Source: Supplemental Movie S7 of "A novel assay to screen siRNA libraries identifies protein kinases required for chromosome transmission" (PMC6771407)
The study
The authors built an imaging assay in human cells carrying a non-essential artificial chromosome that expresses short-lived GFP, and used it to screen siRNAs, mainly against protein kinases, for effects on chromosome transmission. Selected genes were then examined in more detail in HT1080 fibrosarcoma cells and non-transformed retinal pigmented epithelial (RPE) cells.

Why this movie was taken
It belongs to a live-imaging set made to follow cells through division after siRNA knockdown of individual kinases. The file name gives the target here as TAOK1. It is a single greyscale panel with no printed labels, clock or scale bar, 408 frames of 646 by 511 pixels. The main text does not state the cell line (RPE or HT1080), the fluorescent marker, the frame interval or the pixel size for this movie. Because the set was made to follow chromosomes in mitosis, the signal is presumably a chromatin label, but this is not confirmed.

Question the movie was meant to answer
How do the chromosomes and nuclei of cells treated with TAOK1 siRNA behave before, during and after cell division?

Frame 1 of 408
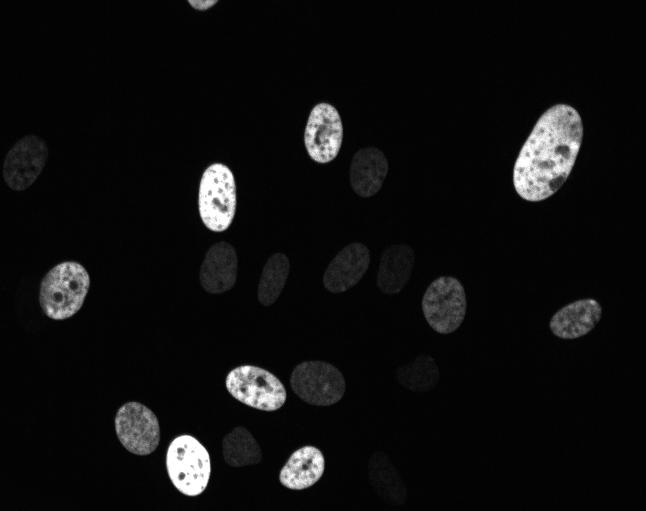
These are adherent human cells, all in interphase at the start, seen only through their nuclei. The signal fills smooth ovals with a mottled texture and spares dark round holes that are very likely nucleoli, which fits a chromatin label such as a tagged histone, though the marker is unconfirmed. Cytoplasm and spindle are invisible, so the chromosomes must report on both.

Normally, a cell that has copied its DNA condenses it, breaks down its nuclear envelope and aligns sister chromatids on a microtubule spindle. The spindle checkpoint delays anaphase until kinetochores are attached, then the sisters separate and two nuclei reform. TAOK1 is a STE20-family kinase linked in other work to microtubule regulation and stress signalling; a checkpoint role has been reported but disputed. Its depletion might therefore cause misalignment, lagging chromosomes, altered mitotic timing or micronuclei.

No cell here shows condensed chromosomes, a metaphase plate or separating daughters, and I see no clear micronuclei. Brightness differs greatly between neighbours, probably through unequal reporter expression rather than DNA content. One nucleus is much larger than the rest; it may be polyploid from an earlier failed division, or simply spread flatter. Knockdown efficiency cannot be judged from this frame.

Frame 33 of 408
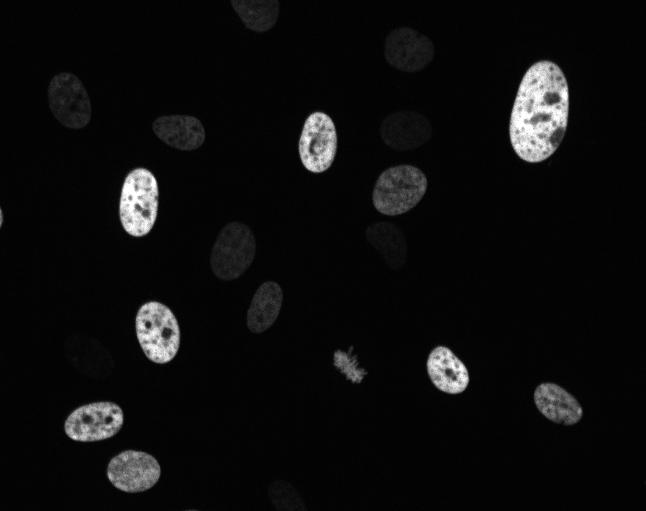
One cell has entered mitosis and already gathered its chromosomes into a rough plate. Its dim nucleus was smooth for most of the interval, then turned finely granular around frame 28, as expected in prophase, when condensin compacts the chromatin. By frame 33 the oval outline is gone and the chromosomes form a compact bar, so the envelope has broken down and a spindle, unseen here, has presumably captured and congressed them. The same material glows brighter once compacted, which strengthens the case for a chromatin label.

Chromosome arms project from the bar, most clearly near one end. That fits late prometaphase or early metaphase; one frame cannot show whether any chromosome is truly misaligned. Congression within about five frames argues against a gross spindle assembly failure in this cell, though its knockdown is unknown.

The other cells remain in interphase and migrate, some passing close to neighbours. The giant nucleus turns slightly but keeps its nucleoli and shows no condensation.

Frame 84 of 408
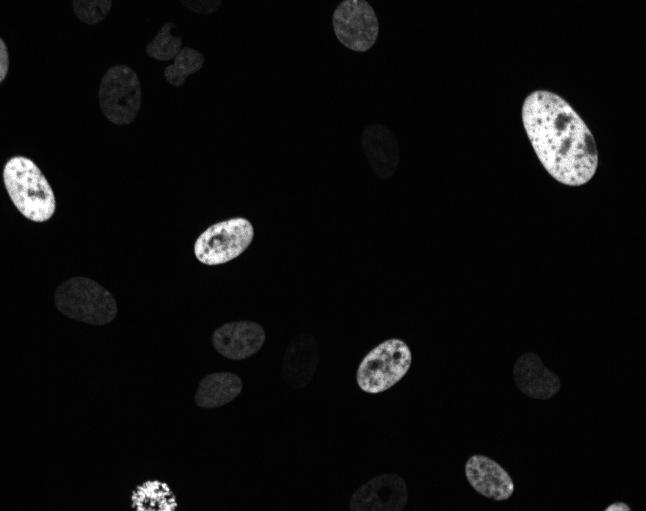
Two cells have now completed chromosome segregation, and a third is entering mitosis. In the first, a chromosome arm loops out from the plate at frame 34 and trails from one daughter set at 35, when the sisters are already apart; by 36 it has been drawn in. The checkpoint was therefore satisfied and cohesin cleaved about five frames after the chromosomes first clustered. By frame 50 both daughters had larger, smoother nuclei, consistent with decondensation and envelope reassembly, and they moved apart. One remains notched at frame 84.

A dim nucleus near the upper edge was coarsely granular at frame 67, as in prophase, an open ring at 69 and a plate at 71, with separated sets at 73. Neither division leaves a bridge, lagging chromosome or micronucleus that I can see, though faint errors could be missed. The second pair is now lobed and still reforming; that is common in early G1, so it is not yet evidence of a defect.

At the lower edge, a strongly labelled nucleus that was granular at 83 is a rounded mass of individually condensed chromosomes at 84, so its envelope is probably just breaking down. An indented interphase nucleus crossed the lower right corner between about 39 and 57 with one or two tiny bodies beside it; they could be micronuclei or debris, and their origin was not seen. The giant nucleus remains in interphase.

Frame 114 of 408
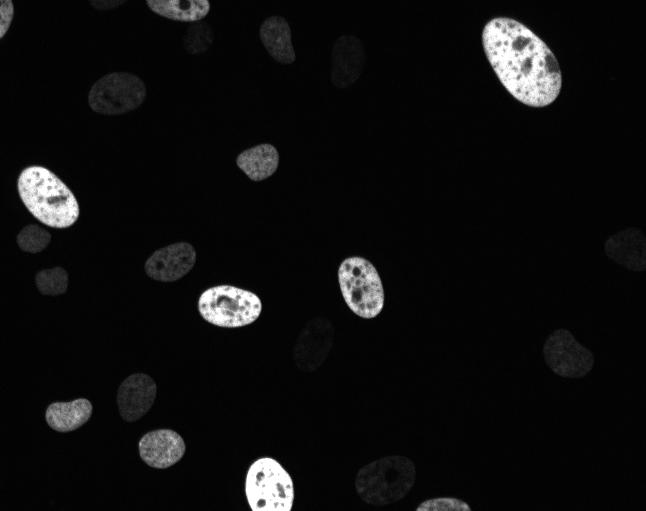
Three cells completed mitosis at a similar pace, so nothing here points to a checkpoint arrest. The lower-edge cell drew its condensed chromosomes into a plate by frame 86, with some chromatin protruding on one side through 88, and had separated sets at 89, about five frames after it first looked fully condensed. The moderately labelled cell near the top became granular by frame 90, formed a ring at 92 and a plate bristling with arms by 95, and separated its sisters at 98. The dim cell on the left was an oval nucleus at 100, a ring at 102 and a plate from 104 to 107, with separated sets at 108.

Anaphase requires APC/C-driven destruction of securin and cyclin B, so these cells relieved checkpoint inhibition promptly. In the negative-control companion movie, three well-sampled cells took five to six frames over the same steps, so the pace here is not abnormal. Too few cells were seen to exclude a slight change.

I see no clear bridge, lagging chromosome or micronucleus. As chromatin decondensed, the daughters swelled and dimmed; one lower daughter is indented at 114, as early G1 nuclei often are. The giant nucleus drifts but stays in interphase.

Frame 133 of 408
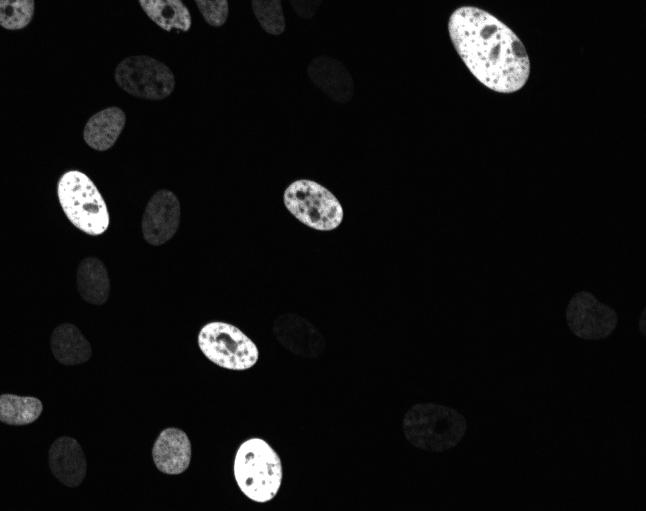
The visible cells all stay in interphase, and the youngest daughters are rebuilding their nuclei. The left pair, which separated at about frame 108, are small and angular at 114. By 133 both have swollen while moving apart; the upper one has become a smooth oval, while the lower passes through a notched shape near 121 and stays blunt-angled. This fits chromatin decondensing as nuclear import and membrane growth enlarge the new nuclei, with shape settling more slowly than size. They still lack the large dark nucleoli of older neighbours, presumably because early G1 nucleoli are small and only later fuse.

A moderately labelled nucleus, probably a daughter of the division near the top, goes from angular to oval as its cell migrates left, so its earlier shape was temporary. The notched nucleus on the right stays indented, so not every irregular outline resolves on this timescale.

A nucleus at the upper edge develops a ragged lower margin by 130, still present at 133. It could be a bleb, a fold or a small adjoining fragment; a micronucleus is not established. The giant nucleus shows no condensation.

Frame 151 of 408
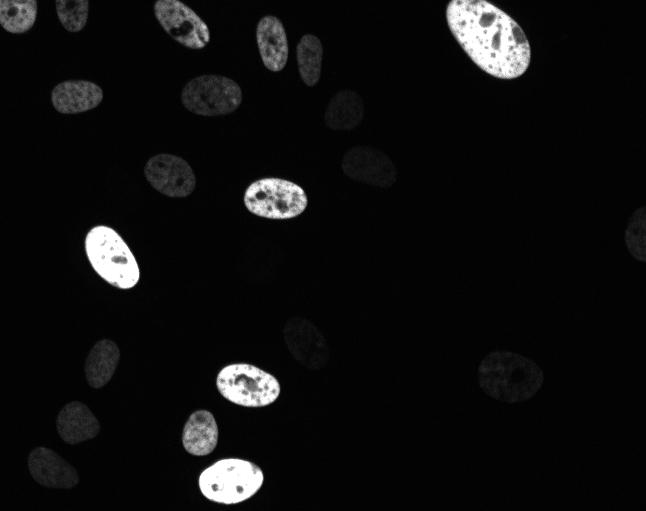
No cell enters mitosis in this interval: every nucleus in view keeps an interphase texture while the cells migrate and turn. The strongly labelled nucleus at the bottom swings its long axis from upright to nearly horizontal by frame 142, with its nucleoli intact, probably as the cytoskeleton reorients it during migration.

The upper-edge nucleus with the ragged margin now has a smooth outline. Its marginal notch closed into a dark pocket by about 142, which at 151 lies as a narrow dark cleft near its lower end. This favours a fold or invagination of the envelope over a micronucleus.

A moderately labelled nucleus, probably a daughter of the lower-edge division, gains a round dark area near one end by 148. That could be nucleoli fusing as G1 proceeds, though a local dent would look similar.

The lower of the left daughters remains angular while its sister is oval, so its shape is slow to settle. The notched nucleus is leaving the field, so its fate may be lost. The giant nucleus has still not condensed.

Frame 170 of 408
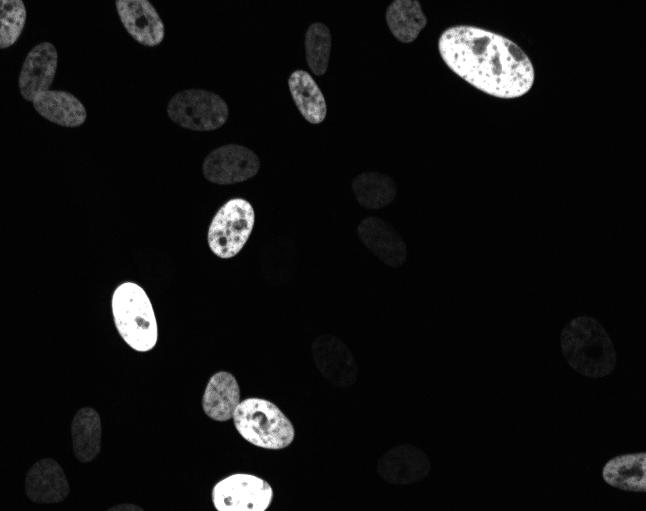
No cell enters mitosis here. The population stays in interphase and keeps migrating, which brings separate nuclei together. The moderately labelled nucleus near the bottom, probably a daughter of the lower-edge division, closes on a strongly labelled neighbour and abuts it by frame 167, while two nuclei at upper left meet at around 164. These pairs would look binucleate in a single frame, but both formed by approach, so they are not evidence of failed cytokinesis.

The strongly labelled central nucleus turns from nearly horizontal to steeply upright, carrying its nucleoli with it. It therefore rotates as a unit, probably driven by the cytoskeleton.

The dark area I linked to nucleolar fusion has faded into general mottling, so that reading is weakened. The upper-edge nucleus no longer shows a clear cleft, which again favours a transient fold.

The notched nucleus has left the field. A different indented nucleus has entered at the top, its history unknown. The giant nucleus remains uncondensed.

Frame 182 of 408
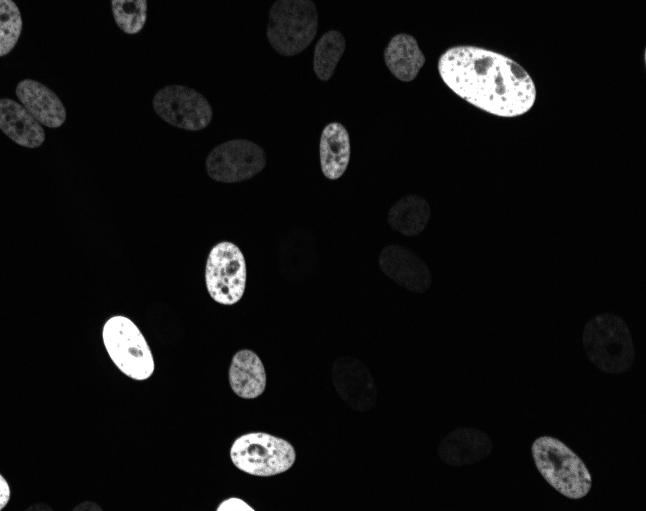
No cell enters mitosis in this interval. The population stays in interphase, and neighbours keep changing partners as they migrate. The moderately labelled nucleus near the bottom, probably a daughter of the lower-edge division, separates from its strongly labelled neighbour by about frame 174. The upper-left pair slides from end-to-end to side-by-side contact. This mobility supports the earlier view that these are independent cells meeting, not binucleate products of failed cytokinesis.

That moderately labelled nucleus now shows thin, crossing dark lines by 178–182. They are probably shallow envelope folds or gaps between chromatin domains; they lack the smooth granularity expected of prophase, and its outline stays intact. The strongly labelled central nucleus continues its slow turn with its nucleoli in place.

The indented nucleus at the top has become more angular, so its shape is also changing. The giant nucleus keeps its large nucleoli and remains uncondensed. With no new division, this stretch adds nothing about TAOK1 in segregation.

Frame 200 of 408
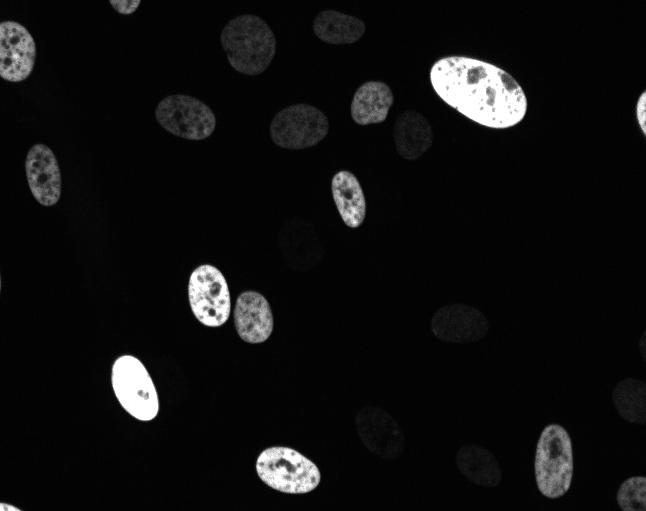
No cell enters mitosis here; the population stays in interphase, and migration keeps rearranging it. The moderately labelled nucleus that showed crossing dark lines loses them by about frame 191 and regains a mottled texture with small round dark spots, its outline intact throughout. That rules out the lines as the start of prophase and favours shallow envelope folds that relaxed, perhaps as cytoskeletal forces on the nucleus changed during migration. Its cell then moves up beside the strongly labelled central nucleus, another pairing made by approach.

The upper-left pair comes fully apart: one nucleus leaves the field by frame 194 while the other moves away from it and turns upright. Their independent movement strongly supports separate cells rather than a binucleate product of failed cytokinesis.

The indented nucleus near the top still has a notch at frame 200, so its deformation lasts longer than the folds, but without its history I cannot tie it to a faulty division. The giant nucleus remains uncondensed.

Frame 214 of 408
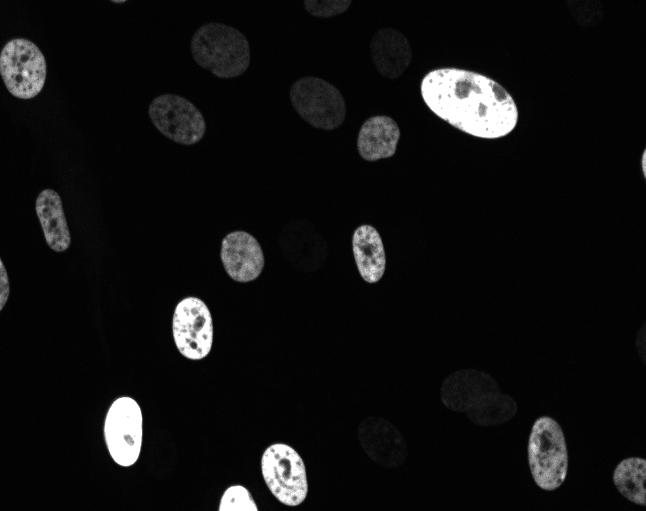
No cell enters mitosis here. The cells remain in interphase, and migration keeps making and breaking nuclear contacts. The moderately labelled nucleus, probably a daughter of the lower-edge division, slides along its strongly labelled neighbour and is clear of it by about frame 209, confirming that they were separate cells. Toward the lower right, two dim nuclei that began far apart converge, touch by frame 212 and appear partly overlapped at 214. Alone, that last frame could suggest a bilobed or binucleate cell, but their approach rules out a shared failed division as the cause of this contact; thin cell margins probably overlap.

The brightest nucleus on the lower left develops a shallow dent around frames 205–207 that smooths out by 209, probably a brief mechanical deformation. The upper nucleus with the notch keeps it, so that deformation is more persistent. The giant nucleus retains its nucleoli and stays uncondensed. This interval provides no new evidence on segregation.

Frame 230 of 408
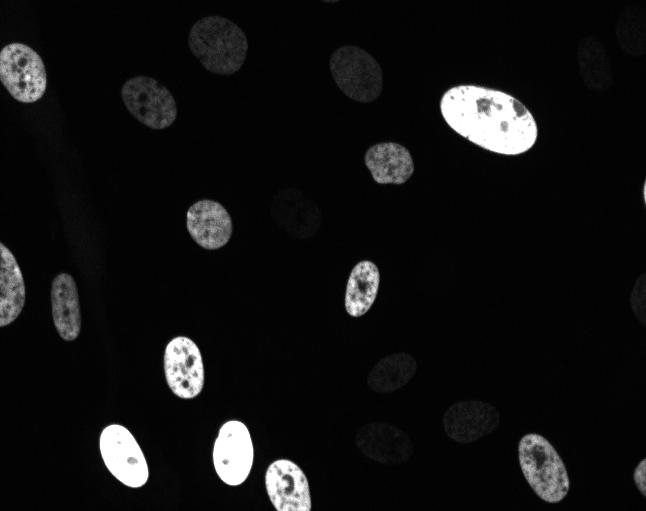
The population stays in migrating interphase almost to the end of this interval. Five divisions had separated their chromosomes by about frame 108, and no condensed chromosome cluster has been seen in the roughly 120 frames since. With so few cells this could be chance, though slowed cycling from knockdown, imaging stress or siRNA handling is also possible. The negative-control companion movie shows no clear mitosis for about its first 190 frames, so a quiet stretch like this is not by itself evidence of TAOK1 loss.

The two dim nuclei that overlapped toward the lower right are apart by frame 217 and keep diverging as their cells move on, confirming a passing contact between separate cells. The lower of them is finely granular by 230 with its outline intact, which may be the start of prophase.

The notched nucleus near the top seems to turn, its indentation shifting from its right side at 214 to its lower side by 230. A dent that travels with the nucleus is probably a lasting feature of its envelope or lamina rather than pressure from a fixed neighbour, though its origin remains unknown.

A very strongly labelled interphase nucleus moves in from the lower edge. The giant nucleus keeps its nucleoli and remains uncondensed.

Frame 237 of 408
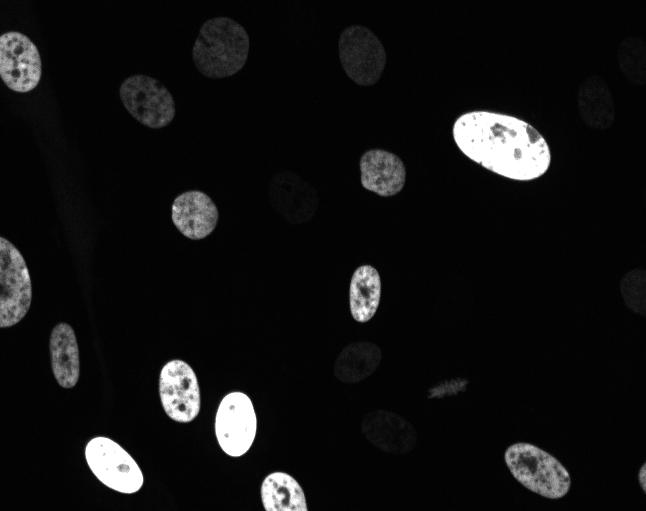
A sixth cell has entered mitosis, and it captures and congresses its chromosomes within about five frames. Its dim nucleus at lower right, one of the pair that had overlapped at 214, goes from finely to coarsely granular by frame 232 as its chromatin condenses. By 233 its smooth outline is gone and the chromosomes form an open ring, so the envelope has very probably broken down. In other human cells, early prometaphase chromosomes form such a rosette while kinetochores attach to the sides of microtubules (PMC5832872); here the spindle is unseen.

By 235 the ring has collapsed into a cluster with material trailing below it, and by 237 that has become a narrow plate bristling with arms. The stragglers were therefore gathered in, which argues against gross failure of congression in this cell, though its knockdown is unknown. Anaphase has not begun.

The long gap in divisions was thus not a permanent arrest of the whole population. The giant nucleus remains uncondensed.

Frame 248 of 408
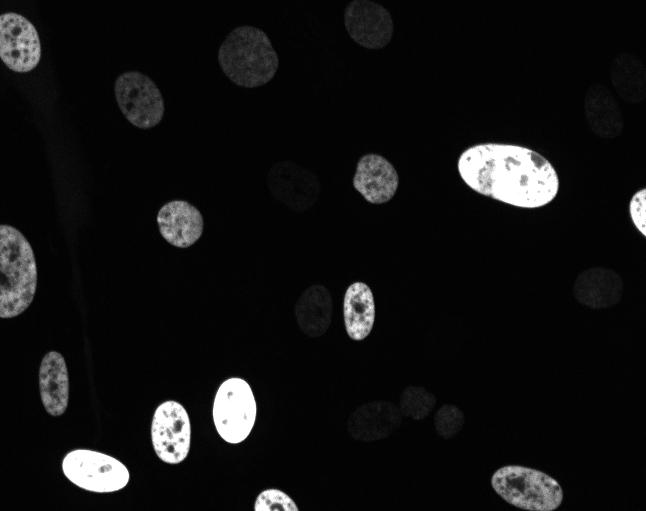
The sixth cell has completed segregation and is rebuilding two nuclei. Its narrow plate looks broader at 239, either because it tilted or because the sisters were just starting to part, and two compact, well-separated sets follow at 240. Separation therefore came seven frames after the ring stage, so this cell's checkpoint did not hold it for long. As in the earlier divisions, I see no clear bridge, lagging chromosome or micronucleus, though its dim label could hide a small one.

The daughters are lobed at 243–244, then swell and smooth by 248 as chromatin decondenses and, presumably, import resumes through a new envelope. They stay close together, and one reaches a dim interphase neighbour. That trio could be mistaken for a multinucleate cell, but its history says otherwise.

The giant nucleus remains uncondensed, but develops a fluctuating, less intense band ending at a small marginal indentation. This is probably an envelope groove; whether it persists remains to be seen.

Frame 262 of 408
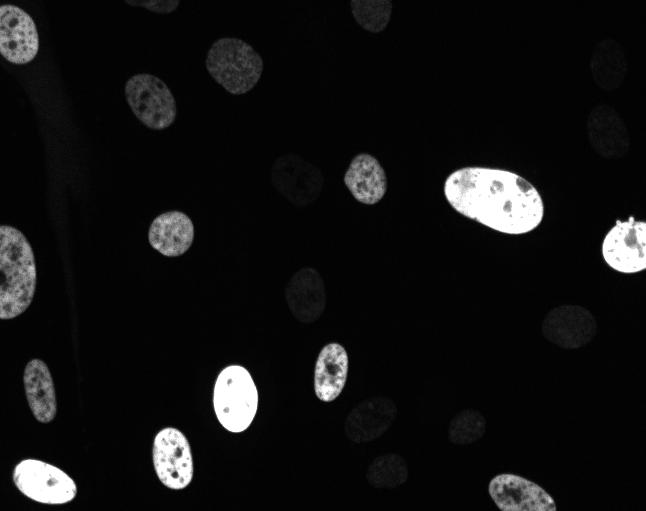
No cell completes a division here, but a dim nucleus near the top is probably entering prophase. Its even texture becomes finely granular by about frame 262 while its outline stays intact, as the sixth cell's nucleus did before its ring stage. Condensin-driven compaction would explain this; only envelope breakdown would confirm it.

The sixth cell's daughters swell slightly and move apart. The one touching the dim interphase neighbour is clear of it by about 253, confirming separate cells.

A strongly labelled nucleus entering from the right carries two or more small knobs on its upper margin. They persist through 262 and appear attached, so they are probably nuclear buds or blebs, from local lamina weakness or mis-segregated chromatin. Touching micronuclei remain possible. Their formation was not seen, so neither a faulty mitosis nor TAOK1 loss can be blamed.

The giant nucleus keeps its pale band, weaker and nearer one end by 262. That persistence favours a slowly shifting envelope groove; it remains uncondensed.

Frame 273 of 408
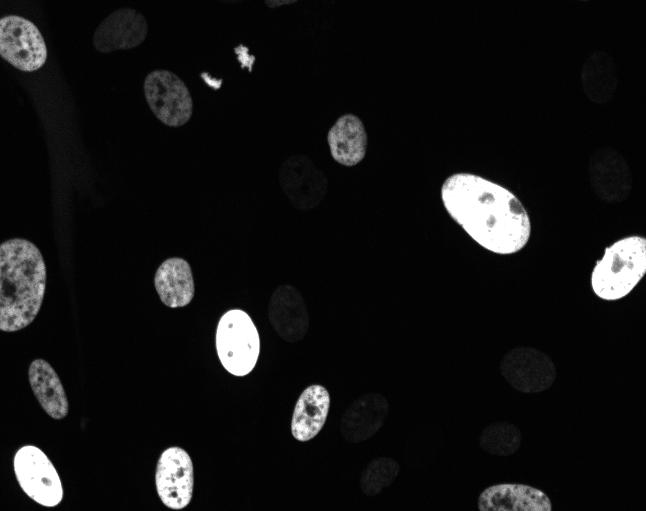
A seventh cell has divided, and an eighth enters mitosis at the upper edge. In the seventh, the finely granular nucleus near the top was indeed in prophase: by frame 266 it has become an open rosette of individually condensed chromosomes. They draw into an irregular cluster at 267 and a plate bristling with arms by 269. The plate persists at 271, and two separated anaphase sets follow at 272, so cohesin was cleaved about six frames after the rosette. This matches the sixth cell's pace and again shows no checkpoint arrest.

I see no bridge or lagging chromosome. One set is a compact bar and the other broader and lobed, probably because they are tilted differently; unequal segregation is not excluded.

The eighth cell's dim nucleus is coarsely granular at 267 and a ragged cluster of condensed chromosomes at 268, so its envelope breaks down within about two frames of the seventh cell's. It slips out of the field by 270, and its congression cannot be judged.

The knobbed nucleus turns and its knobs shrink to low bumps along the margin, which favours buds or blebs over separate micronuclei. The giant nucleus's pale band has largely faded, consistent with a transient groove, and it remains uncondensed.

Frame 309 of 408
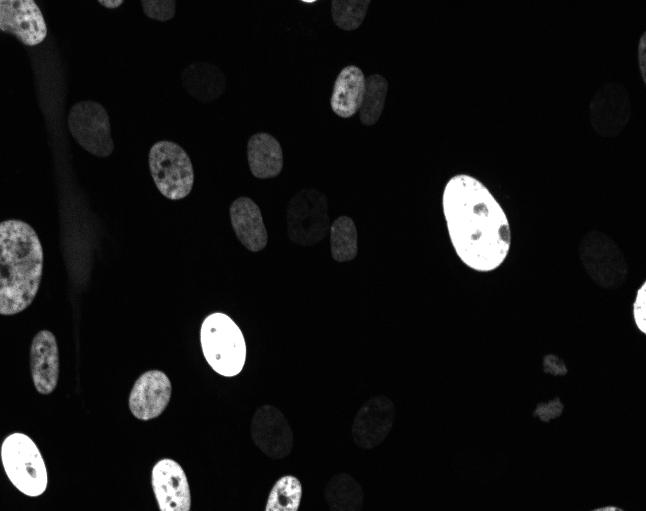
A ninth cell has entered mitosis and separated its chromosomes at the pace of earlier ones. A dim nucleus at lower right is granular but still oval from about frame 297 to 301, as in prophase. At 302 its outline is gone and condensed chromosomes form a ring with projecting arms, which gathers into a plate before two separated anaphase sets appear at 307. The checkpoint was therefore satisfied or bypassed within five frames of the ring. I see no clear bridge or lagging chromosome, though the dim label could hide one.

The eighth cell probably also divided: a compact, two-lobed nucleus enters at the upper edge at 274, where its chromosomes had left, and swells into a smooth oval by about 284. Its anaphase and sister were not seen.

The seventh cell's daughters are lobed but similar in size at 279, which weakens my concern about unequal segregation. One takes in a dent at 280 that looks like an enclosed dark pocket until about 291, then opens at the margin and shrinks to a notch by 302. That is probably a transient envelope invagination in early G1; daughters in the negative-control movie dent too.

The knobbed nucleus is leaving the field with its fate unresolved. The giant nucleus turns more upright, still uncondensed.

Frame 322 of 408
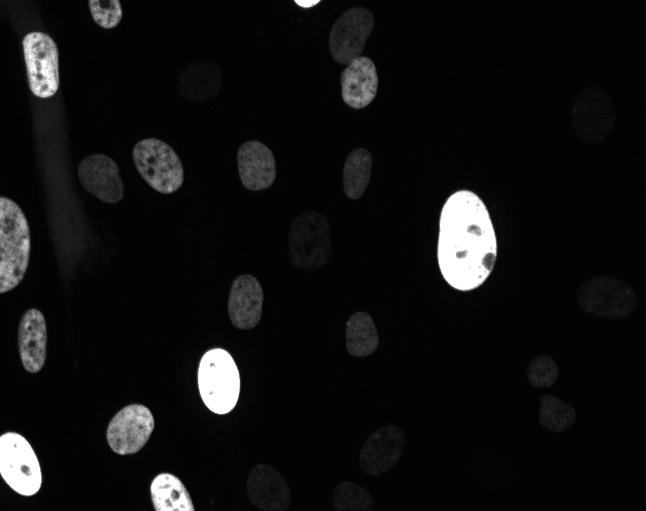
The ninth cell's daughters leave mitosis and rebuild their nuclei. Compact at 309, they are lobed at 311. At 313–315 one looks much narrower, but by 322 it is a round nucleus only slightly smaller than its angular sister. The mismatch was therefore mostly tilt or uneven early expansion, though loss of single chromosomes would not show. The pair stays close, with no clear bridge or micronucleus at this dim level, and no new cell enters mitosis.

Near the top, a dim nucleus pulls away from its moderately labelled neighbour by about 318, confirming separate cells, and that neighbour then abuts another nucleus.

One cell's body is faintly visible at the left as a spindle shape with a thin tail, and it has been in the field since long before this interval. It is probably a migrating cell containing unbound label or autofluorescence. The strongly labelled nucleus at upper left moves along its upper part, so may belong to it, although overlap is possible.

The giant nucleus keeps turning upright with its nucleoli intact, uncondensed.

